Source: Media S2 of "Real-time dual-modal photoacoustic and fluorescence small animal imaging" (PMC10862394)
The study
The authors build a system that records photoacoustic cross-sections (half-ring ultrasound array) and whole-body fluorescence of a living mouse at the same time, and test it by following an injected dye.

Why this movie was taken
It is part of the dye metabolism test. An anaesthetised male Balb/c nude mouse, held vertically in warm water, received indocyanine green (ICG, 30 µg in total) through a tail vein. A title card comes first. Left: greyscale photoacoustic section at liver level, excited at 790 nm; brightness reflects light absorption, by tissue and blood as well as ICG. Green arrows mark the liver. Right: whole-body fluorescence, excited at 785 nm, shown in green and reporting ICG; the white line and arrow appear to mark the level of the left section (stated for a similar figure). The body was scanned up and down, about 60 s per cycle, for about one hour. The printed clock is in minutes. Scale bars 2 mm, different in each panel.

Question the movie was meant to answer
How do the photoacoustic image at liver level and the whole-body fluorescence change, if at all, over time after ICG injection?

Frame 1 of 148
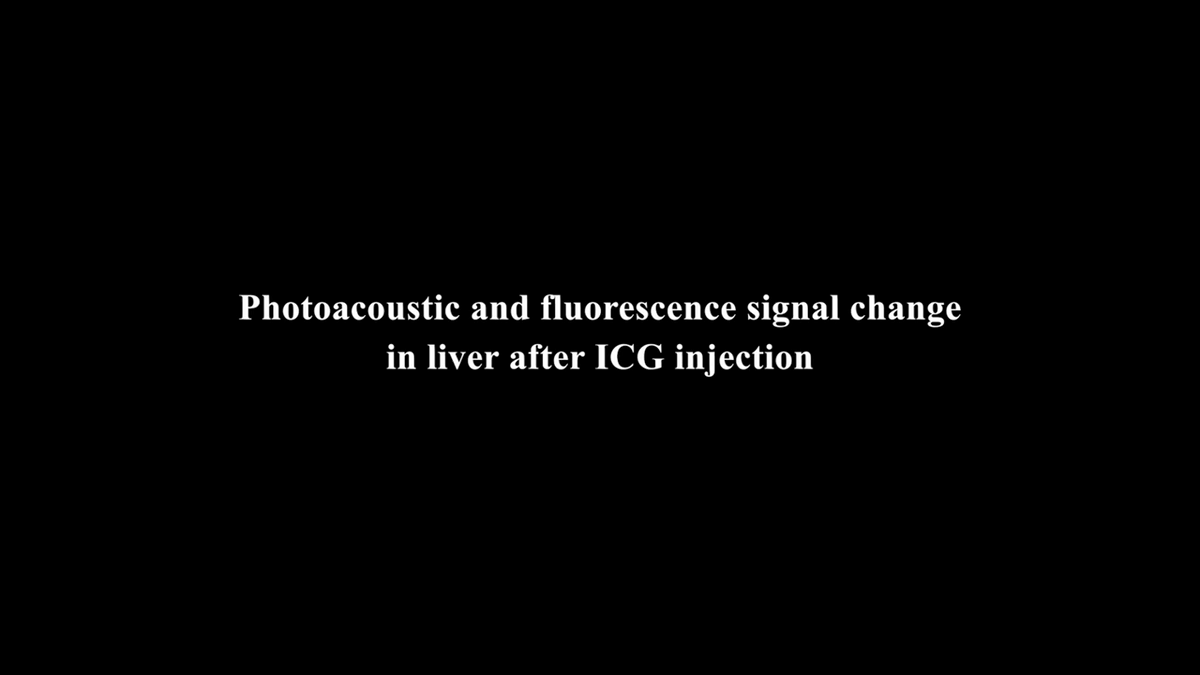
The system is the mouse liver as a blood-clearing organ, followed through indocyanine green (ICG) given by tail vein. From other work, ICG binds almost at once to plasma proteins, mainly albumin and lipoproteins, so it stays largely in the vessels. Venous blood carries it through the heart and lungs, and the hepatic artery and portal vein then deliver it to the sinusoids. There, plasma passes through the fenestrated endothelium and hepatocytes take the dye up through OATP and NTCP transporters. They do not metabolise it appreciably but export it unchanged into bile, which drains to the gallbladder and intestine. "Dye metabolism" here therefore really means uptake and excretion, with plasma clearance usually taking minutes and biliary passage longer.

The experiment probes this route in two ways. Photoacoustic signal at liver level reports absorption at 790 nm, where haemoglobin contributes a background beneath any ICG. Whole-body fluorescence reports ICG itself, weighted toward superficial tissue, and can be quenched where dye is concentrated, so the two need not rise and fall together.

The animal's state cannot be judged yet: this frame is only a title card announcing signal change in the liver after injection, with no tissue, dye or clock shown.

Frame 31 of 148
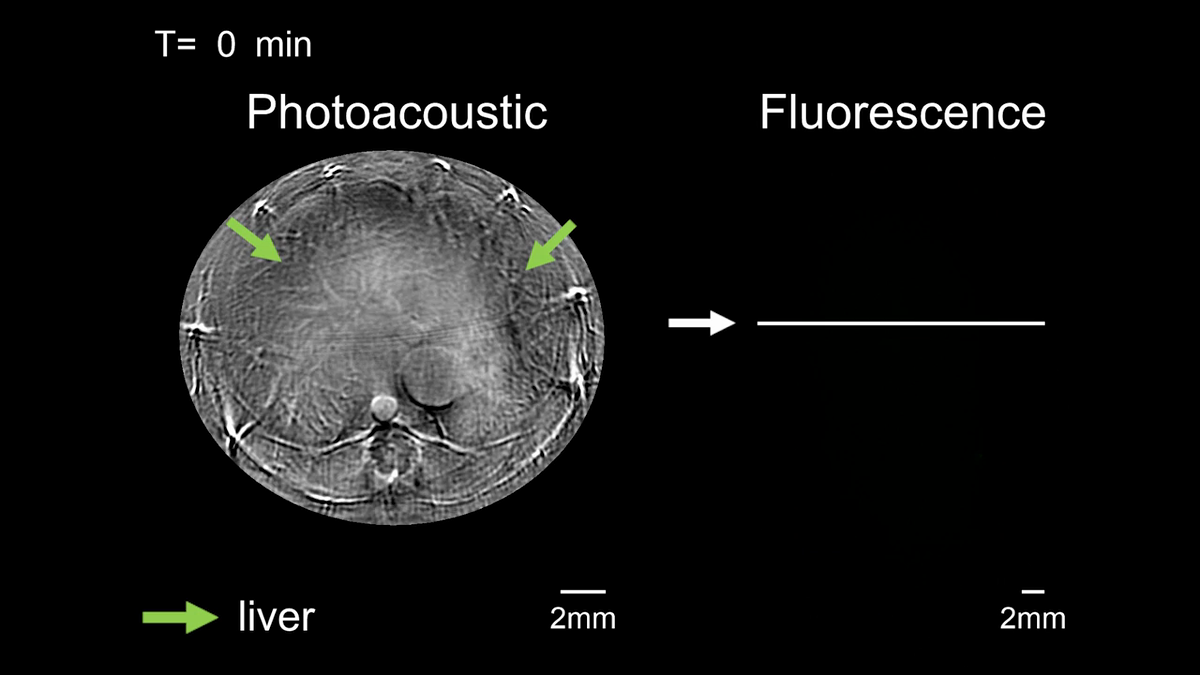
At time zero the liver is still essentially free of dye, so the mouse is showing its own absorption. Whole-body ICG fluorescence is almost black, including at the marked liver level, so ICG either has not been injected yet or has not reached the imaged tissue in amounts this display can show.

The photoacoustic section therefore serves as a baseline, and its contrast at 790 nm is probably mostly haemoglobin. The bright round profile just in front of the vertebra is most likely the aorta, filled with oxygenated blood. Bright spots around the body wall fit vessels running with the ribs. Faint curved, branching lines inside the liver are probably portal or hepatic vein branches, set in parenchyma that absorbs diffusely because its sinusoids hold so much blood. The rounded, dark-rimmed body beside the aorta may be part of the stomach, but this frame cannot settle that.

Any later brightening in the liver must be judged against this blood signal, not against zero.

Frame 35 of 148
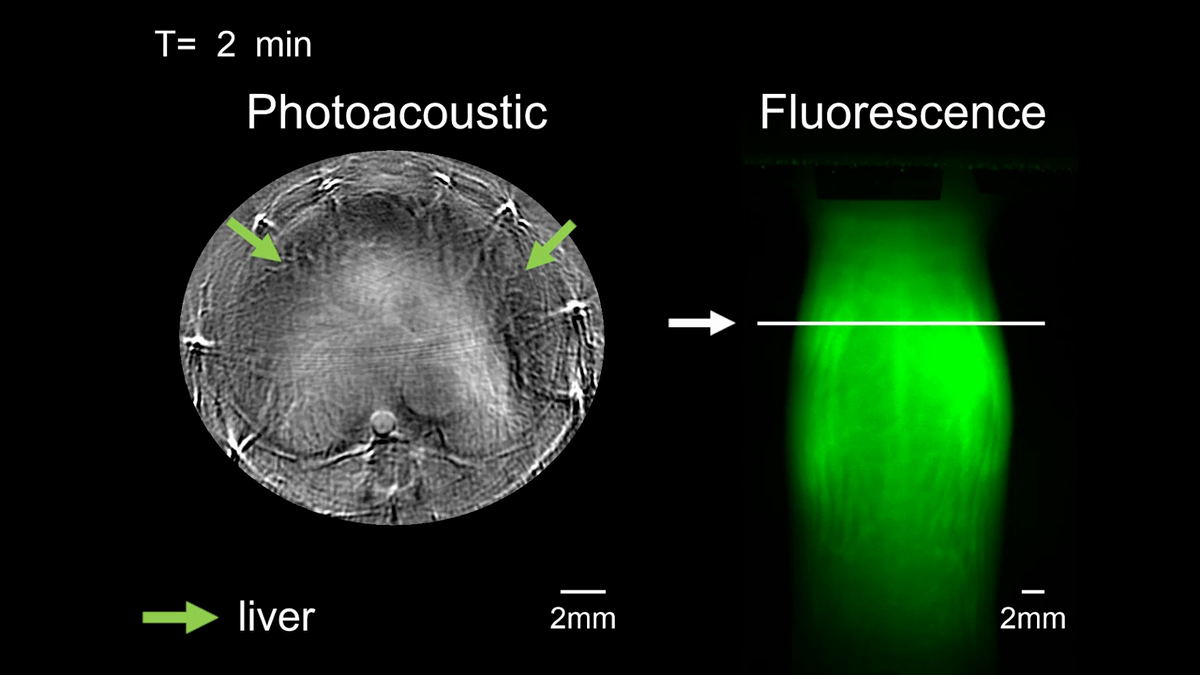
ICG has now entered the circulation and spread through the trunk: fluorescence is still almost absent at 1 min but fills the body by 2 min. A mouse's blood recirculates within seconds, so the dark first minute most likely preceded injection, and a single scan cycle is too slow to catch the first pass.

The broad glow probably comes from protein-bound ICG in plasma, seen through the body wall. The strongest fluorescence, a patch at and just below the marked level on one side, is probably liver, where dye-filled sinusoids add to early hepatocyte uptake. One frame cannot separate these two pools, and the patch looks saturated.

The liver's photoacoustic signal shows no comparable jump; the deep parenchyma is at most modestly brighter, and vessel branches stand out less. The aorta and ribs have shifted and the rounded body beside the aorta has lost its outline, so the animal probably moved or the section changed level. That makes small absorption gains hard to assign to ICG.

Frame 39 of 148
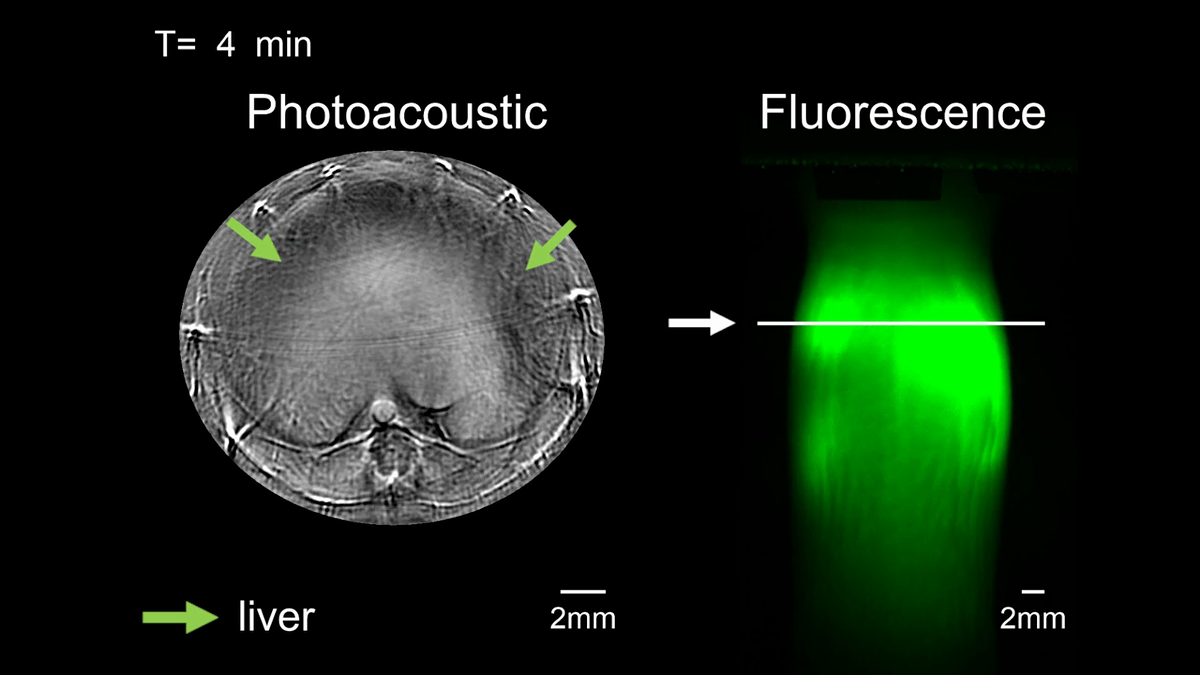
The liver is now pulling ICG out of the circulation. Between 2 and 4 min the lower trunk and the body above the liver dim, while fluorescence at the marked level rises. The first patch spreads into a broad saturated mass and a second appears on the opposite flank, probably other liver tissue close to the body wall. The liver's gain is essentially complete on this display by 3 min, whereas most of the trunk's dimming falls between 3 and 4 min.

The opposite trends help separate the two pools: dye held only in sinusoidal plasma should fade along with the rest of the blood, so hepatocytes are probably taking it up. Bleaching would not explain a gain in one organ. Saturation hides how much the liver itself is still gaining.

The photoacoustic section at 4 min returns close to the anatomy seen at time zero, so the two can be compared. The deep parenchyma is about 6% brighter on the display, and the vessel branches that stood out before injection have lost about a third of their contrast. That is what dye entering the tissue between the branches should do, raising its absorption toward that of the blood in them. The match is not perfect, so position may still contribute. The aorta stays bright, as expected if haemoglobin dominates there.

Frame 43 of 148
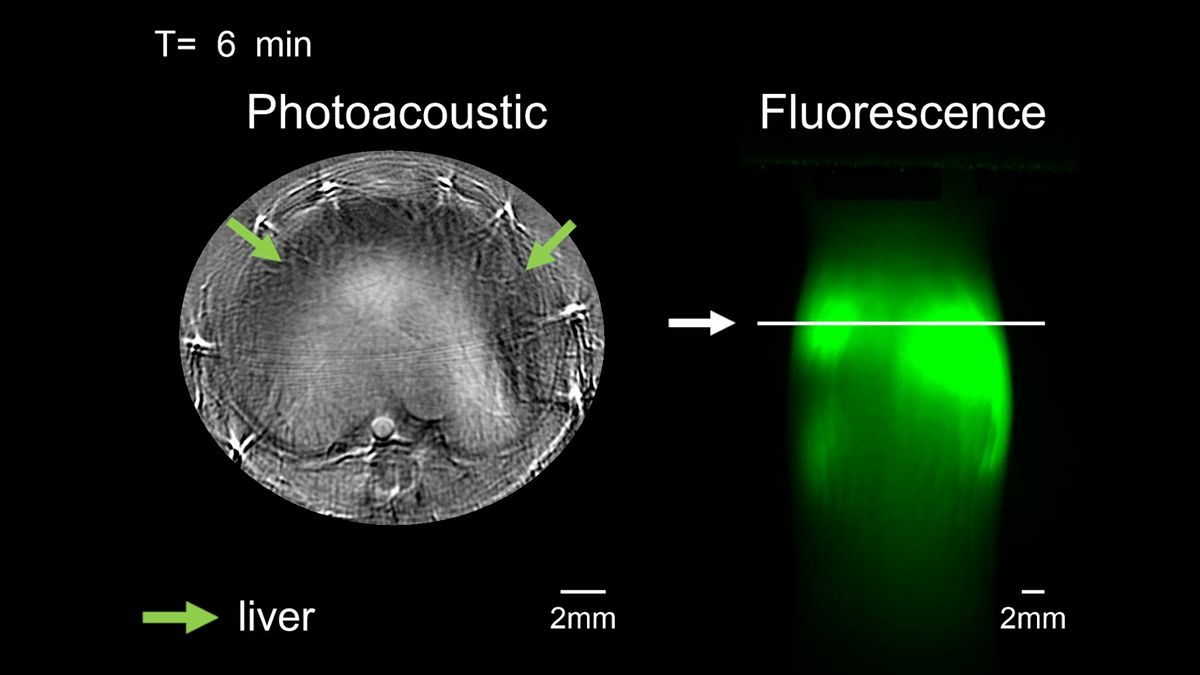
The mouse is still clearing ICG from its blood at about the pace of the first minutes. Between 4 and 6 min the lower trunk, the midline between the two bright flanks and the body above the liver all dim steadily, the lower trunk with a half-time of roughly 3 min, while the cores of both liver patches stay saturated. This fits plasma dye falling as hepatocytes hold what they have taken up.

The patches' margins also draw in slightly. That need not mean the liver is losing ICG: dye fading from the overlying skin and muscle would lower the glow at the edges. Early export into bile, or quenching in dye-loaded hepatocytes, could contribute. A short pair of bright streaks on the flank, just tailward of the larger patch, has been visible since 3 min and holds its brightness as the trunk around it fades. It could be early dye-laden bile in upper intestine, or the edge of a liver lobe; its end has not moved by 6 min.

The photoacoustic section barely changes until 5 min. At 6 min the deep parenchyma looks brighter, yet the outer liver at the arrows is no brighter, and looks darker on one side. The ribs, aorta and vertebra shift at the same step, so a breath, movement or a new level is as likely a cause as dye accumulation.

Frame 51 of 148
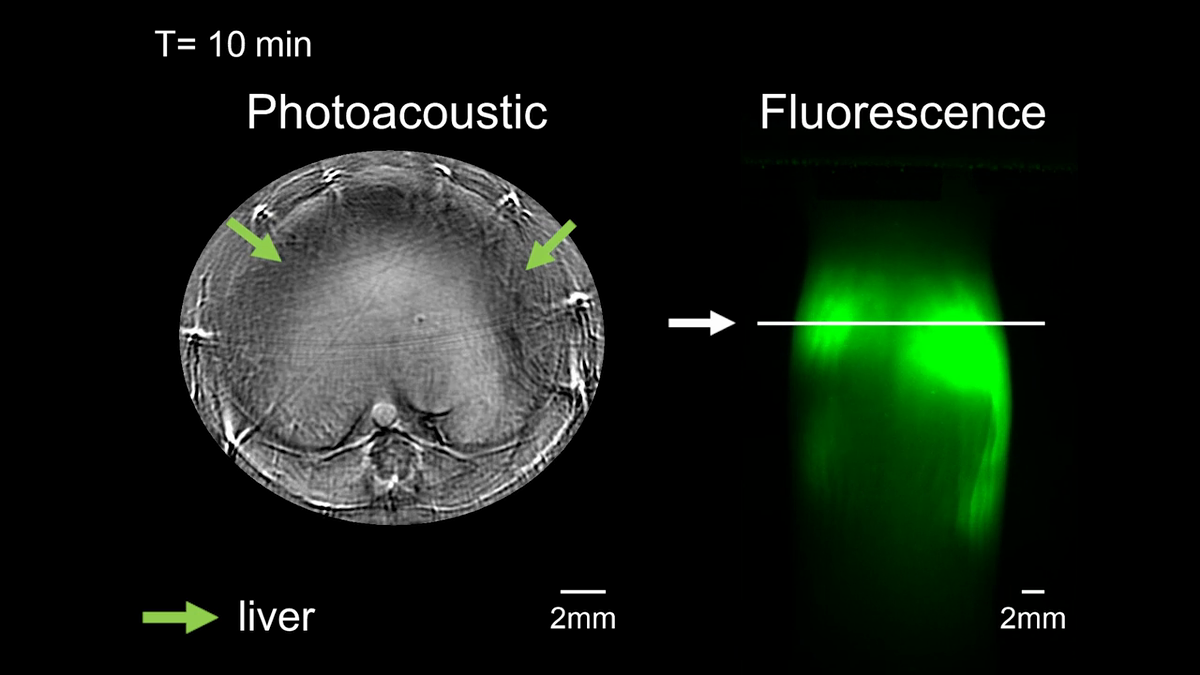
The liver is now exporting ICG as well as storing it, and the dye has probably reached the upper small intestine. A narrow bright tract runs tailward along the flank from the larger liver patch and lengthens by roughly 6 mm between 6 and 7 min. Its front then holds its place to 10 min while its far end brightens and dims from scan to scan. A blood vessel should have filled early and faded with plasma; a front that jumps ahead while the trunk dims better fits dye-laden bile moved along by flow and peristalsis, although gut folding into view could contribute to the jump. From other work, hepatocytes secrete ICG into bile largely through MRP2.

Both liver patches shrink only slightly, so export has not emptied them.

The photoacoustic section alternates between two anatomical configurations, probably different breathing phases, postures or levels. Within each, the parenchyma changes little, so the extra brightness at 6 min was probably positional. The vessel branches nevertheless remain faint against the parenchyma in both, as they have been since 4 min, which a positional switch alone would not explain and which fits dye held in the tissue.

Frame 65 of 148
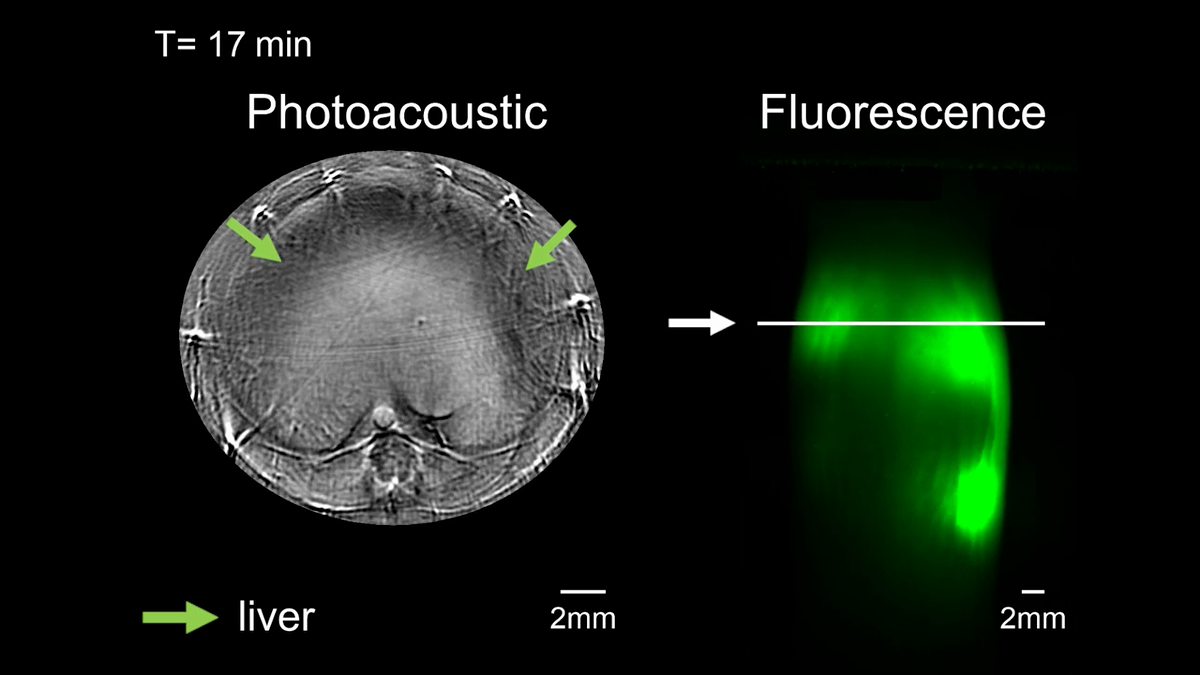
The liver is now visibly unloading ICG, and dye-laden bile has probably collected in a loop of small intestine. From 10 to 15 min the saturated part of the larger liver patch shrinks steadily while the far end of the flank tract gains a little signal. Between 15 and 16 min, within about one scan cycle, a compact, saturated mass about 4 by 6 mm appears there, roughly 15 mm tailward of the marked level. The study's companion section cut through this level labels intestine there, which supports the identity. The tract's front advances only a millimetre or two, so this is filling in place rather than further travel.

Such an abrupt gain suggests a pulse, perhaps bile released by gallbladder contraction or gut contents gathered by peristalsis, although a filled loop swinging toward the body wall would look similar. By 17 min the saturated liver area has fallen by nearly two-thirds since 10 min and the opposite patch is dimmer, supporting net export.

The liver's photoacoustic section looks nearly the same at 10 and 17 min, apart from a brief positional change at 12 min: the parenchyma stays bright and the vessel branches stay muted. Haemoglobin probably supplies much of this absorption, and display scaling could hide a small loss of ICG.

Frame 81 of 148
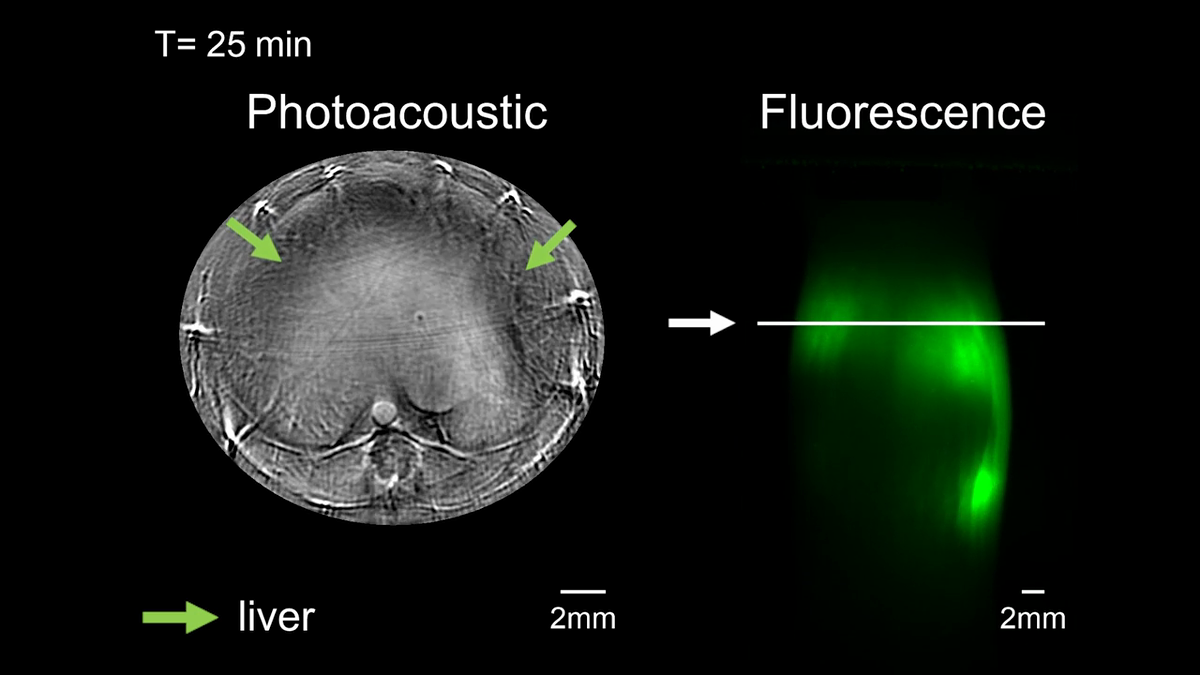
The liver keeps losing ICG gradually, while the intestine handles it in steps. From 17 to 25 min both liver patches fade steadily, and the larger one loses nearly all its saturated core, as expected if hepatocytes export more dye into bile than they still take up from plasma. Bleaching over repeated scans could add to this slow decline.

The presumed gut loop behaves differently. It stays saturated and similar in size until about 22 min, narrows slightly by 23 min, then collapses to a small streak against the flank by 25 min. Intestine is known to reabsorb little ICG, so the loop probably emptied by peristalsis or swung deeper, where overlying tissue hides its dye. No bright front appears farther tailward, so onward transit is unproven. This sudden loss keeps loop movement a serious explanation for its equally abrupt appearance.

The liver's photoacoustic section, apart from positional changes at 18 and 21 min, shows no matching decline, again suggesting that blood dominates its absorption.

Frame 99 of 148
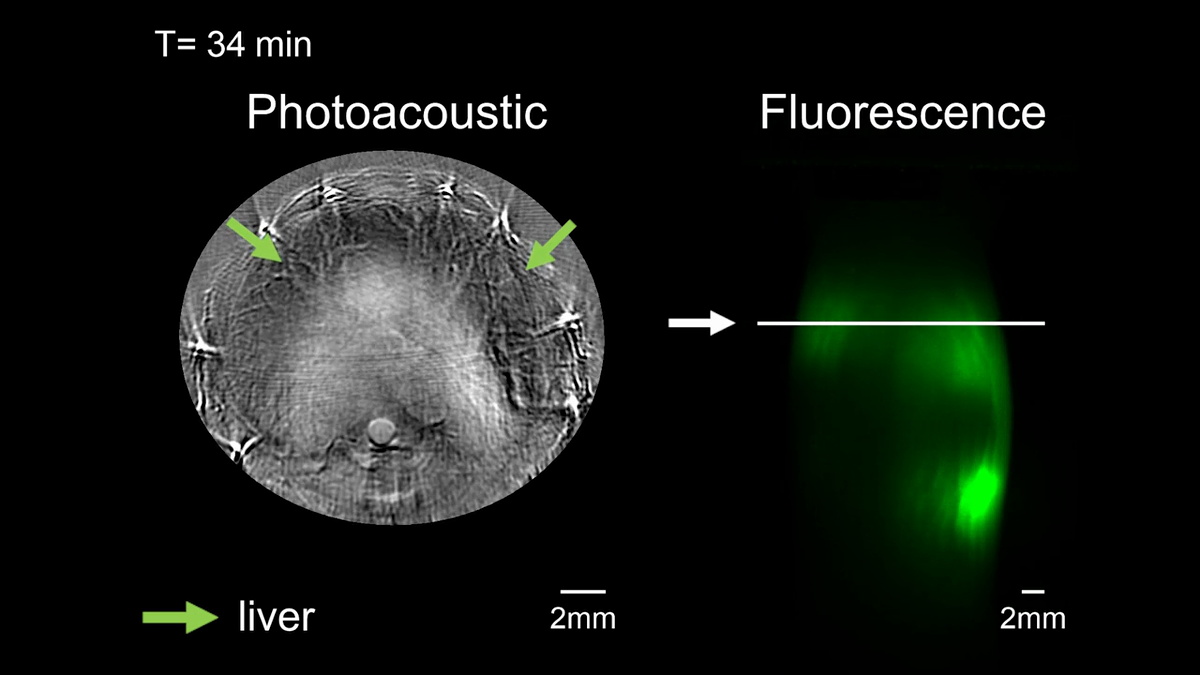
The intestine's dye signal proves reversible: the presumed loop that shrank by 25 min brightens again in the same place. It recovers slightly by 26 min, reaches about 4 by 6 mm by 29 min, holds until about 32 min and is smaller at 34 min. The earlier collapse was therefore not lasting clearance of ICG from this site. Repeated return suggests segmental contractions shuttling dye-laden contents, or a loop swinging toward and away from the body wall. In the study's companion section through this level, a small strongly absorbing body just under the ventral wall, labelled intestine, grows over the same minutes as the fluorescence returns. That fits gut contents gathering near the wall, although absorption alone does not prove they are ICG. A fresh bile pulse is possible, but the flank tract feeding toward the loop dims rather than brightens, which weakens that idea.

The liver meanwhile keeps losing dye smoothly: both patches fade, and the larger, already without a saturated core at 25 min, loses a further third of its brightness by 34 min, as continued biliary export would produce, with bleaching a possible contributor.

The liver's photoacoustic section changes little through 32 min despite this loss, apart from a positional shift at 30 min. At 34 min the aorta, ribs and vertebra change together, so the more central bright parenchyma probably reflects a breath, movement or a new level rather than ICG.

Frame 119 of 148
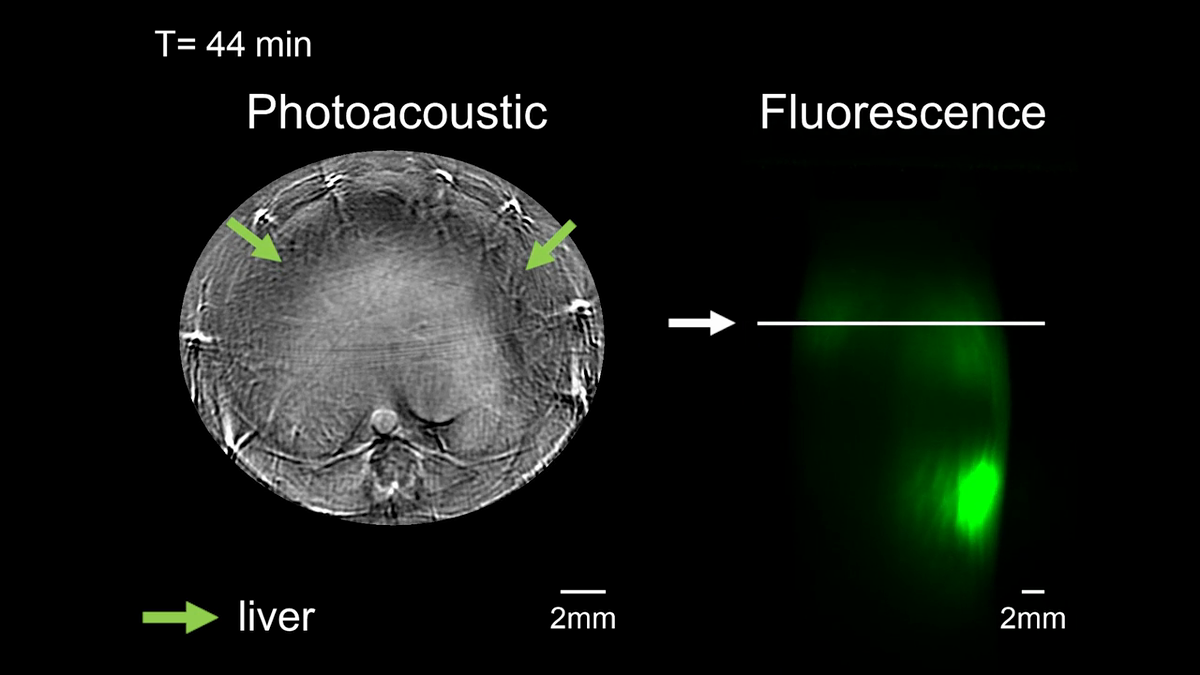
The mouse is in a late excretory phase: the liver keeps losing ICG while the presumed gut loop holds it. From 34 to 44 min both liver patches dim smoothly to a faint glow, as continued biliary export would produce. The loop's saturated area grows again, mostly by about 38 min, to roughly 3.5 by 6 mm, then fluctuates without a clear trend. Bleaching alone cannot explain this redistribution, although it could still add to the liver's decline.

The flank tract toward the loop fades further, so a large new bile pulse is unlikely. More probably, contents are gathering locally or the loop lies closer to the body wall. No bright front moves tailward, suggesting little visible onward transit.

The liver's photoacoustic section is back to its familiar anatomy by 35 min, confirming that the 34-min change was positional; it shifts again at 40, 41 and 43 min. In sections that match in body wall and ribs, the deep parenchyma is about 3% dimmer than near 10 min, and by 42 min a few vessel branches begin to show again. This is a small change in the direction expected as hepatocytes lose dye, on top of a haemoglobin signal that does not go away.

